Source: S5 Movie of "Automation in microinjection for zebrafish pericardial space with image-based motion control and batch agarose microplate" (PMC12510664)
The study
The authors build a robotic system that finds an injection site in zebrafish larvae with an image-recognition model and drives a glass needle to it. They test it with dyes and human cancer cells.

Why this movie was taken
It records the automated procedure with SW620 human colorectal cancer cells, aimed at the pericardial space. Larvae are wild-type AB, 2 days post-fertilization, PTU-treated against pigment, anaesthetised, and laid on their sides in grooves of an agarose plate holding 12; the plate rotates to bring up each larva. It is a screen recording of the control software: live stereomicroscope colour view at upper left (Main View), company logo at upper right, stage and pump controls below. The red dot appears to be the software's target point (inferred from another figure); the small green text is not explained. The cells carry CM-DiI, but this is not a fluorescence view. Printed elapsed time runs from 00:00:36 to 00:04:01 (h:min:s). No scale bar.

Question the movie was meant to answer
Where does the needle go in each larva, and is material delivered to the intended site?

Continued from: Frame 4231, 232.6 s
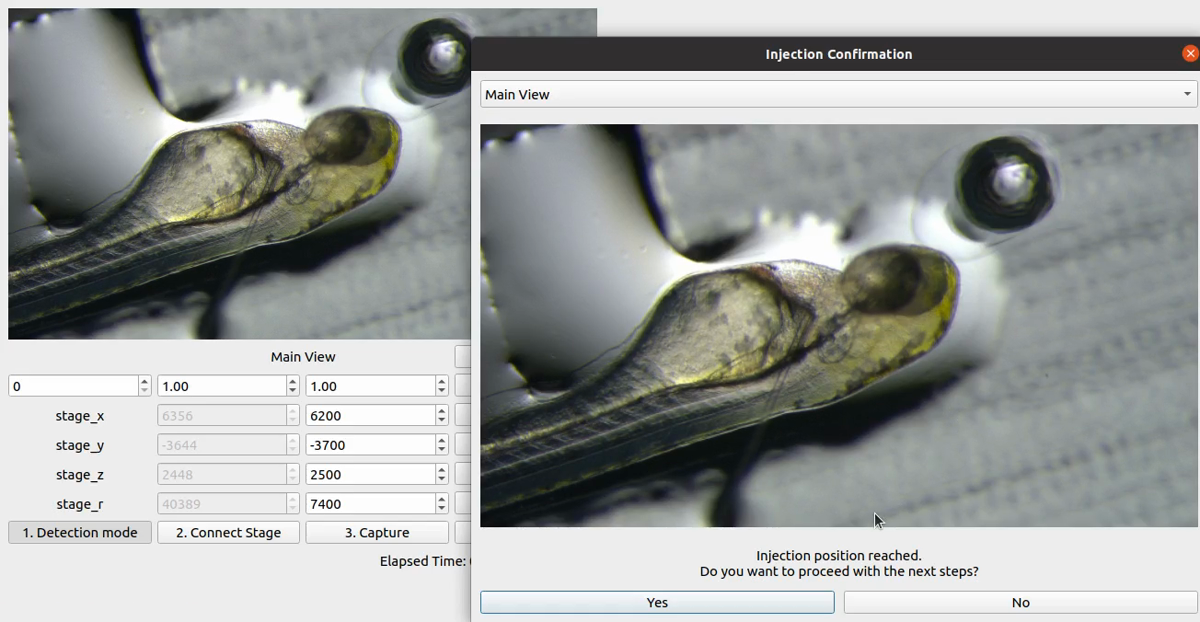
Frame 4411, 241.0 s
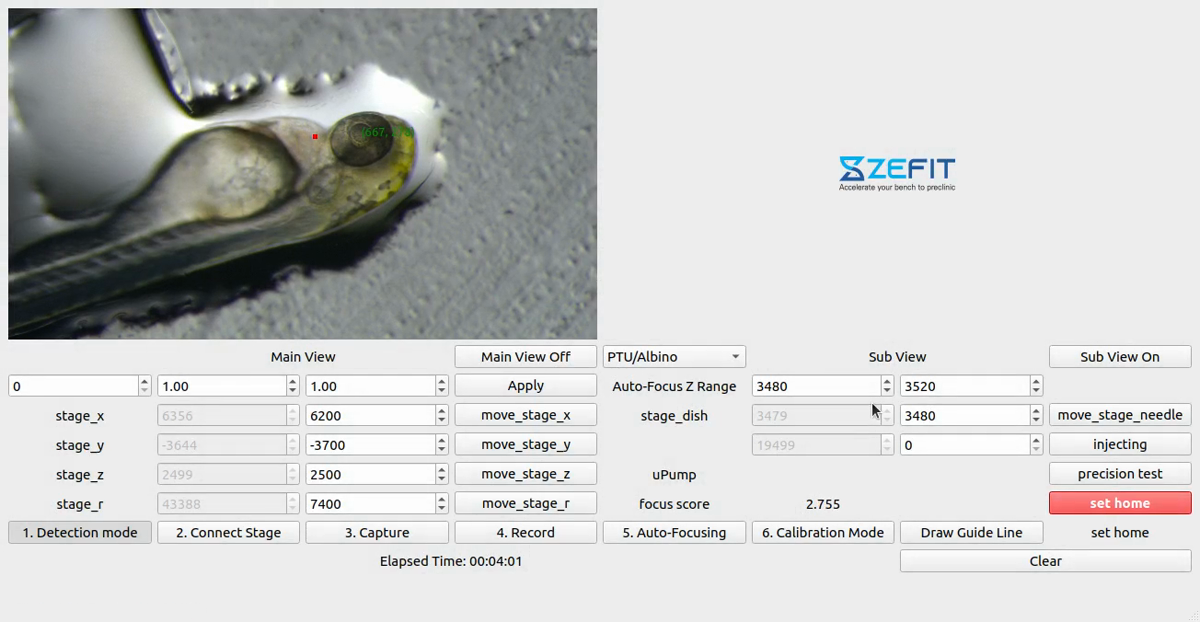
The eleventh larva leaves the needle without obvious injury and with its cavity still filled, and the run then ends. The contents remain tan and granular at 234.0 s with no further build-up, so any delivery was probably over. By 234.9 s the injector is back at 19500, and for the next second and a half the wall stays domed over the same material, without visible bleeding or leak. That favours SW620 cells staying in the cavity, at least briefly.

The larva now in view is probably not a fresh host. The software announces that all detections are complete, no needle comes, and the rotary stage (43389) stands a full circle of twelve grooves past its home setting (7400). The plate has therefore probably brought back the first larva, treated before this recording began; the authors' dye run ends the same way, on a larva already dyed. Its smooth yolk and ventral wall are intact. Its pericardial space is evenly pinkish-tan, with no clear gap beside the eye, like the other fish after their visits. Retained cells would explain that, but its own baseline was not filmed.

Across the series, the software consistently aimed at the pericardial region. Delivery looks probable in most fish and weakest in the third and ninth, but only CM-DiI fluorescence could confirm that human cells are inside.

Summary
Each host is an anaesthetised 2-day zebrafish larva, whose fluid-filled pericardial cavity lies between yolk and head. The recording shows needle visits to eleven larvae. The larva at 241 s is probably the plate's first fish, treated before filming and brought back by a full turn as the software reports completion. (Times are frame labels; the screen clock reads up to about 3 s later mid-movie.)

The glass approaches across the dorsal trunk behind the otic vesicle, reaches its deepest count, and is drawn back slightly during the confirmation pause. Bodies yield passively: the second larva's head is dragged dorsally by 75.7 s, and several others roll on contact.

Soon after the last needle step, the pale space between yolk and eye usually turns tan and evenly granular while the yolk stays almost still, as at 46-47.5 s (first), 149.4-152.7 s (sixth), 181.7-183.8 s (eighth) and 229-232.6 s (eleventh). It stays so after withdrawal. By then the space is about 10-26% darker in ten larvae, but not in the ninth. This is probably SW620 suspension, though heart, blood or tilt could contribute. No bleeding, yolk leak or escape movement is visible.

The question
The movie answers this partly. The aim is clear: the target lies in the pericardial region between yolk and eye, and the shaft points that way. Where the tip ends is not shown, because it is lost in tissue in every fish.

Delivery to the pericardial space is probable in nine of the eleven larvae: all but the third, whose change is gradual and whose heart stays visible, and the ninth, which barely changes. Two comparisons support this. In most fish, at similar focus, a clear fluid gap beside the eye before the visit is gone afterwards; and in the authors' trypan blue run, dye fills the same wedge during the same pause. Mottling before injection (fourth larva, 109.6 s) shows that grain alone is not proof. Without CM-DiI fluorescence, neither human cells nor lasting retention can be confirmed.

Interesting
1. Limp larvae roll or shift under the glass, and the third and tenth stay rolled after withdrawal. The target chosen beforehand may therefore no longer overlie the cavity at injection. The movement is clear; its effect on accuracy is a guess. Test: re-detect the site after contact, then compare dye placement with the head's rotation.

2. Blood tint flickers in mid-cavity before filling, probably with the heartbeat, and the flicker weakens afterwards in every fish but the third, often leaving a patch at the yolk's front edge. I am fairly sure of the weakening, but not of its cause: the suspension may hide the heart, or added volume may compress it (tamponade). Sampling is too sparse for heart rate. Test: high-speed imaging before and after graded injections of cells or clear carrier, with sham-punctured controls.

3. The first and eleventh larvae keep darker eyes, and the eleventh has probable melanophores on the yolk. This suggests uneven PTU response or developmental stage; the difference is clear, the cause uncertain. Pigment could hide cells or mislead target detection. Test: score pigment against detection error and fluorescent cell counts, including unpigmented mutants.

